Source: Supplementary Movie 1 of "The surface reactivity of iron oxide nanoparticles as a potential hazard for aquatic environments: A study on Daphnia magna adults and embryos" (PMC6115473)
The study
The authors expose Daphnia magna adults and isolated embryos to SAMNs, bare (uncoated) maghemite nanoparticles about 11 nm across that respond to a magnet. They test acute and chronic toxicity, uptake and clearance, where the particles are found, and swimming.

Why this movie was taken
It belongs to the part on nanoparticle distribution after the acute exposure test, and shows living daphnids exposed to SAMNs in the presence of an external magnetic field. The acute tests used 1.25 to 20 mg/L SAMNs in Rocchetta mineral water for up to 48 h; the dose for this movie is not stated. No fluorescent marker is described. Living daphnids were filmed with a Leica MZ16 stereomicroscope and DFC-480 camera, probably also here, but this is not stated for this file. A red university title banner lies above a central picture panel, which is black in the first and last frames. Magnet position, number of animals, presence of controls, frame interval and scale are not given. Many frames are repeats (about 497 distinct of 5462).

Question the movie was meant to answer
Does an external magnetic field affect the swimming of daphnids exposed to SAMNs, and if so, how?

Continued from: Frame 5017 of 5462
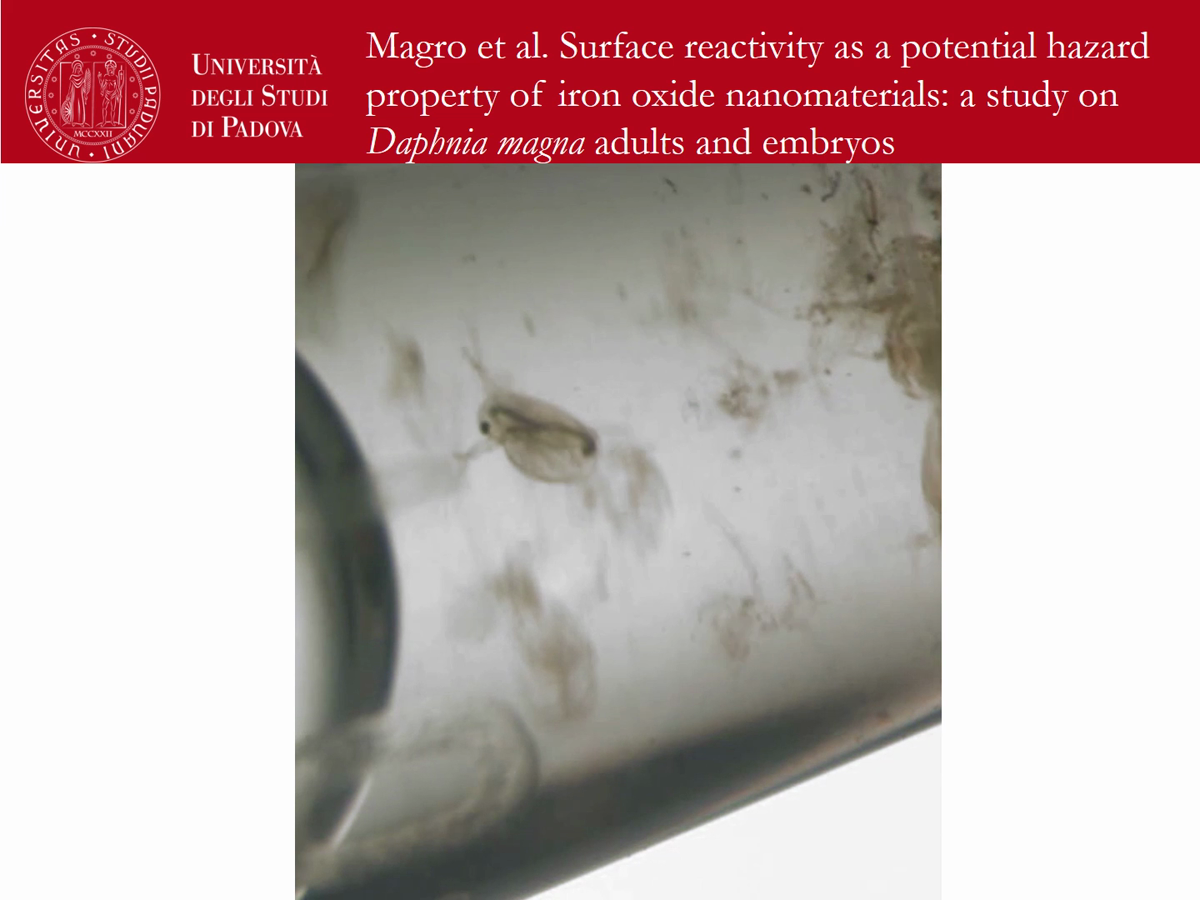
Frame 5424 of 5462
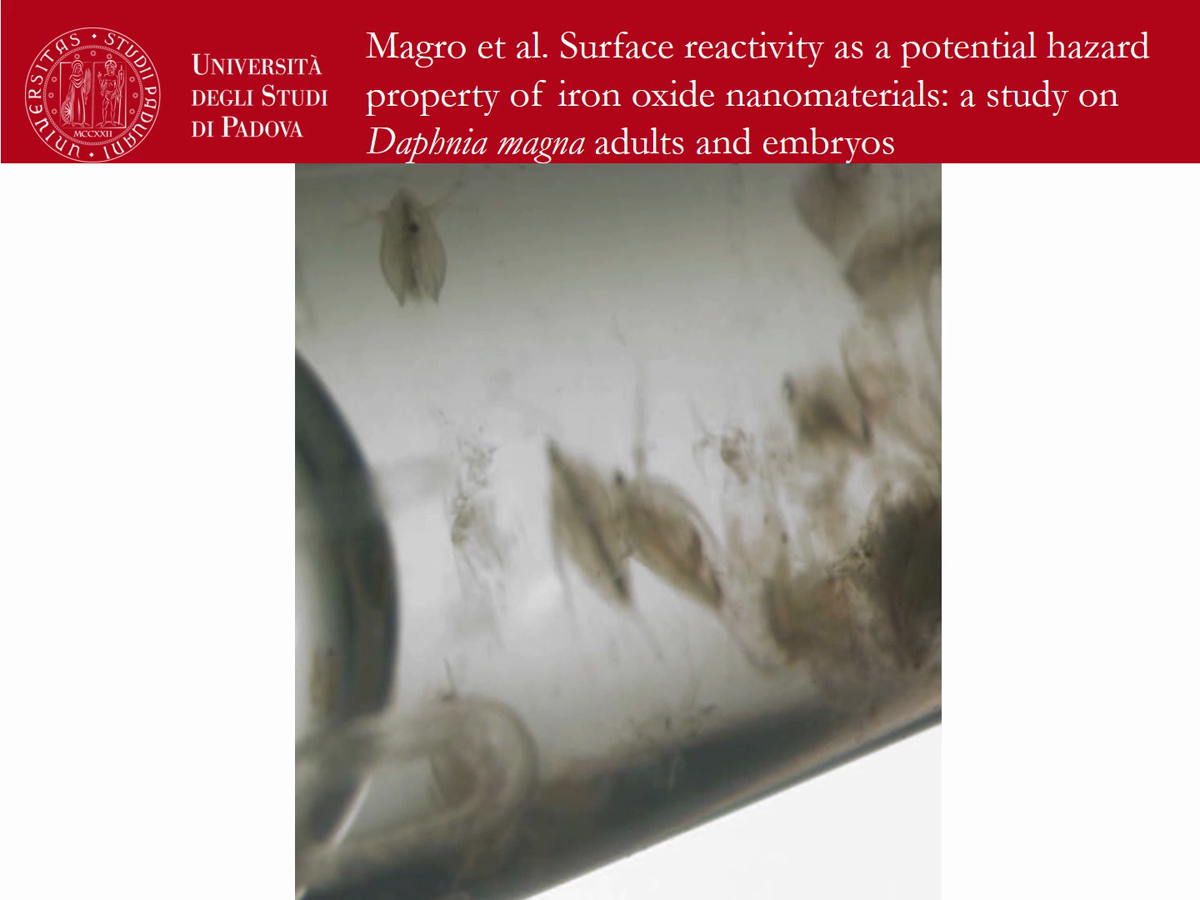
The exposed daphnids sink together with the cast cuticle, then some regain height while others gather beside the clump at the side wall. During the fall, several dark guts run nearly vertical; the upper water then empties, and head-up animals stand low beside the brown tangle. That posture fits hopping, but release from above or pull from a magnet below could also explain the descent. Animals soon reappear high in the vessel, so their antennae probably still deliver thrust.

The clump then darkens and thickens, either from packing or an object behind it, and one dark body beside it barely moves across successive views. Two neighbouring animals end nearly parallel, their rear ends slanting toward it. A particle-filled gut aligned along a side-on field would produce this, which partly revives the torque idea I had weakened. The hold is not uniform: a farther daphnid stays upright near the top, antennae spread, as expected if pull fades with distance. Snagging in cuticle remains possible, and the magnet is not clearly visible.

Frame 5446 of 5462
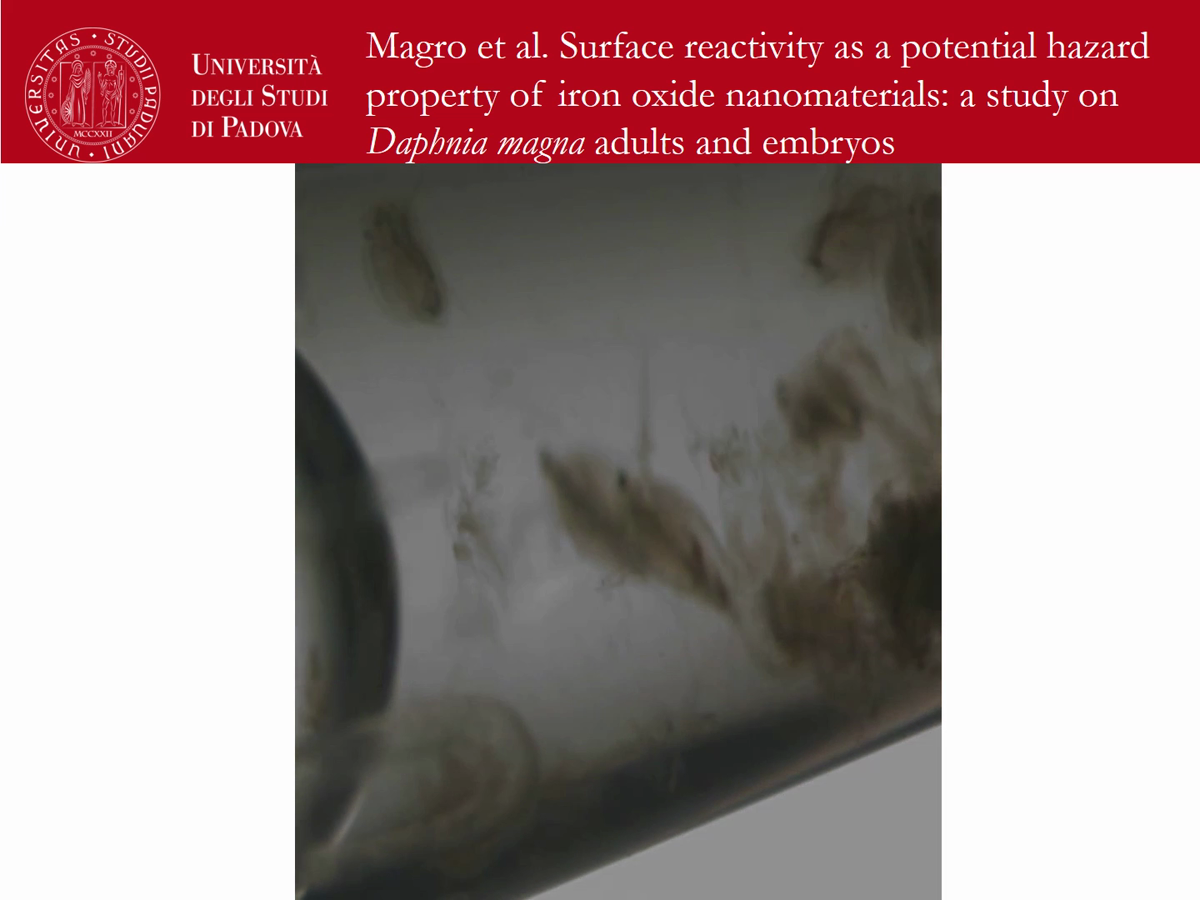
The two daphnids beside the clump come closer to sharing one axis, as expected if a side-on field holds and turns their loaded guts. The nearer animal keeps its eye, body and slant almost fixed, while its neighbour tilts further, its rear end swinging toward the clump until the bodies overlap. Snagged antennae or cuticle strands could also tether one animal and let the other pivot, and the magnet is still not clearly visible.

Away from the clump, the upper daphnid rises slightly, then drops back and rolls from a face-on to a slanted view, so it probably still steers itself with its antennae. Another animal, its gut a sharp dark band, briefly appears near the upper clump and is then no longer distinct, so not every animal there is held.

The closing fade dims everything, so darker bodies no longer report gut load. The clearest evidence for magnetic control remains the first tube's repeated side-switching; here capture looks partial, and swimming persists.

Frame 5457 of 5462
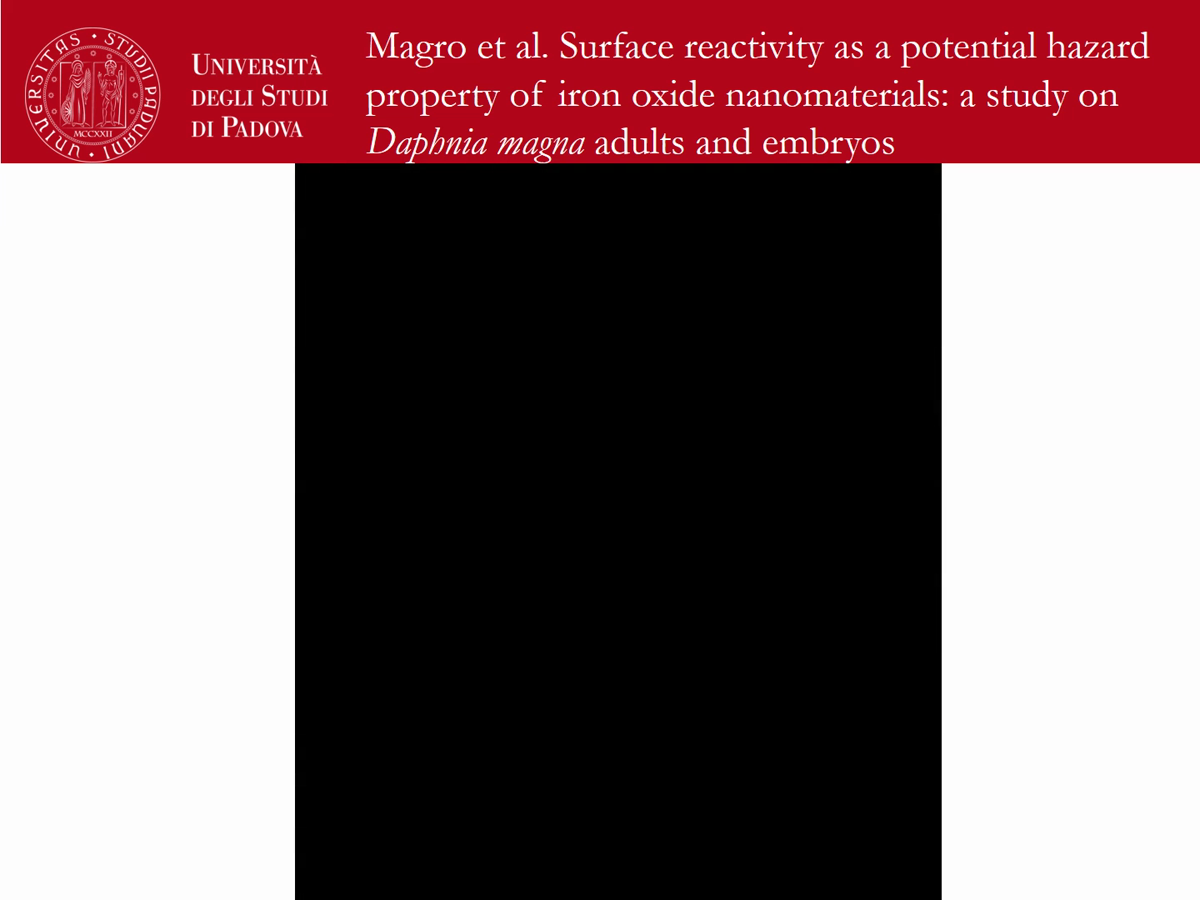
The two daphnids beside the clump keep their overlapping, slanted pose in the last view where they can still be made out. This fits a continuing hold on their loaded guts, though one more moment of stillness cannot rule out tethering by cast cuticle. The upper daphnid also stays near its place. At the upper clump, two dark, hooked bands become distinct side by side, most likely the filled guts of two daphnids turning into side view, both upright, so the animals there do not share the slant of the pair below. The picture then fades to black, so neither release nor recovery is shown.

Taken together, the movie supports a magnet overriding swimming at close range: daphnids in both tubes gathered at the wall nearest it and dispersed when it left, and in the first tube they followed it to the opposite wall and to the tip. Paleness in the second tube came mainly from the black background, and no group that ignored the magnet was shown, so there is no visible control. Maghemite in the gut or on the cuticle is the likely handle. In the close view cast cuticle and dark granular material moved even more readily than the living animals. Antennal swimming apparently persists when the pull weakens, but the movie cannot separate gut from surface load or show lasting harm.

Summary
Daphnia rows with its second antennae against slow sinking while its limbs sweep particles toward the mouth. Swallowed or adhering maghemite would give it a load that a magnet can pull and twist. In the first tube (frames 23 to about 1090), dark-looking daphnids lined the wall nearest the magnet three times (about 61–161, 321–381 and 501–551), dispersed each time it left, followed it to the opposite wall (about 621–671) and crowded low when it was held under the tip (about 761–811). Their later return to the upper water suggests that antennal thrust survived capture. A second group, pale against a black background, did the same: it packed along the magnet's wall (about 1171–1291 and 1431–1491) and spread out after each withdrawal.

In the close view (about frames 1640–5451), dark-filled guts became visible inside living animals. Bodies and debris stayed pinned while others swam (to about 1891), then moved down together. Brown tangles, probably cast cuticle with particles, went up and down repeatedly (about 1900, 2800, 3450–3600, 4240, 4700–4840, 5060). At 3521–3571 a black granular crust lay under them as a probable fingertip showed below the vessel (3551), and then everything slid up the wall. Animals often swam at varied angles meanwhile. Near the end (5424–5446), two beside a clump became nearly parallel, possibly held by their load.

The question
Largely yes for position. The movie shows well that a close magnet can override swimming: in both tubes daphnids gather at its wall, many lying level, and disperse on withdrawal, and in the first tube they also follow it to the opposite wall and the tip. No unexposed or unresponsive group is shown, so hand shade is not formally excluded, although pulls in three directions and the movement of passive cuticle and particles in the close view make it a weak explanation. The close view adds that the hold is partial: some animals are pinned or lined up while others swim among them (frames 1661–1891, 3041–3181), and the magnet itself is never clearly identified there. Whether the field changes stroke rate, speed or steering cannot be judged, since strokes are unresolved and many frames repeat.

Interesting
1. Cast cuticle may be a magnetic load that daphnids shed. Shell-like tangles moved up and down more uniformly than the animals, including up a sloping wall (frames 2791–2861, 3571–3601). In other work, maghemite with a polymer coating adhered to the exoskeleton and limbs of Daphnia at far higher doses (PMC11174764), and moulting is thought to discard surface-bound particles (PMC5302705). Confidence: moderate. Test: measure iron in moults and bodies before and after moulting, and expose isolated moults to a fixed magnet.

2. The filled gut may act like a compass needle. Level bodies near the magnet in both tubes, guts end to end leading into a dark mass (frame 3041) and two nearly parallel animals (5424–5446) suggest torque, but mixed headings at other times and possible snagging argue for caution. Confidence: low to moderate. Test: rotate a uniform field around gut-loaded, surface-loaded and algae-fed animals.

3. Capture seems to be a contest between pull and antennal thrust. Swimmers and pinned bodies coexist, and after a joint descent animals were high again within a view or two while the tangle stayed down (frames 4241–4261). Differences in load, distance or vigour could explain this. Confidence: moderate for the variation, low for its cause. Test: measure escape distance against iron content and stroke rate in each animal, with unexposed animals given the same hand and magnet.

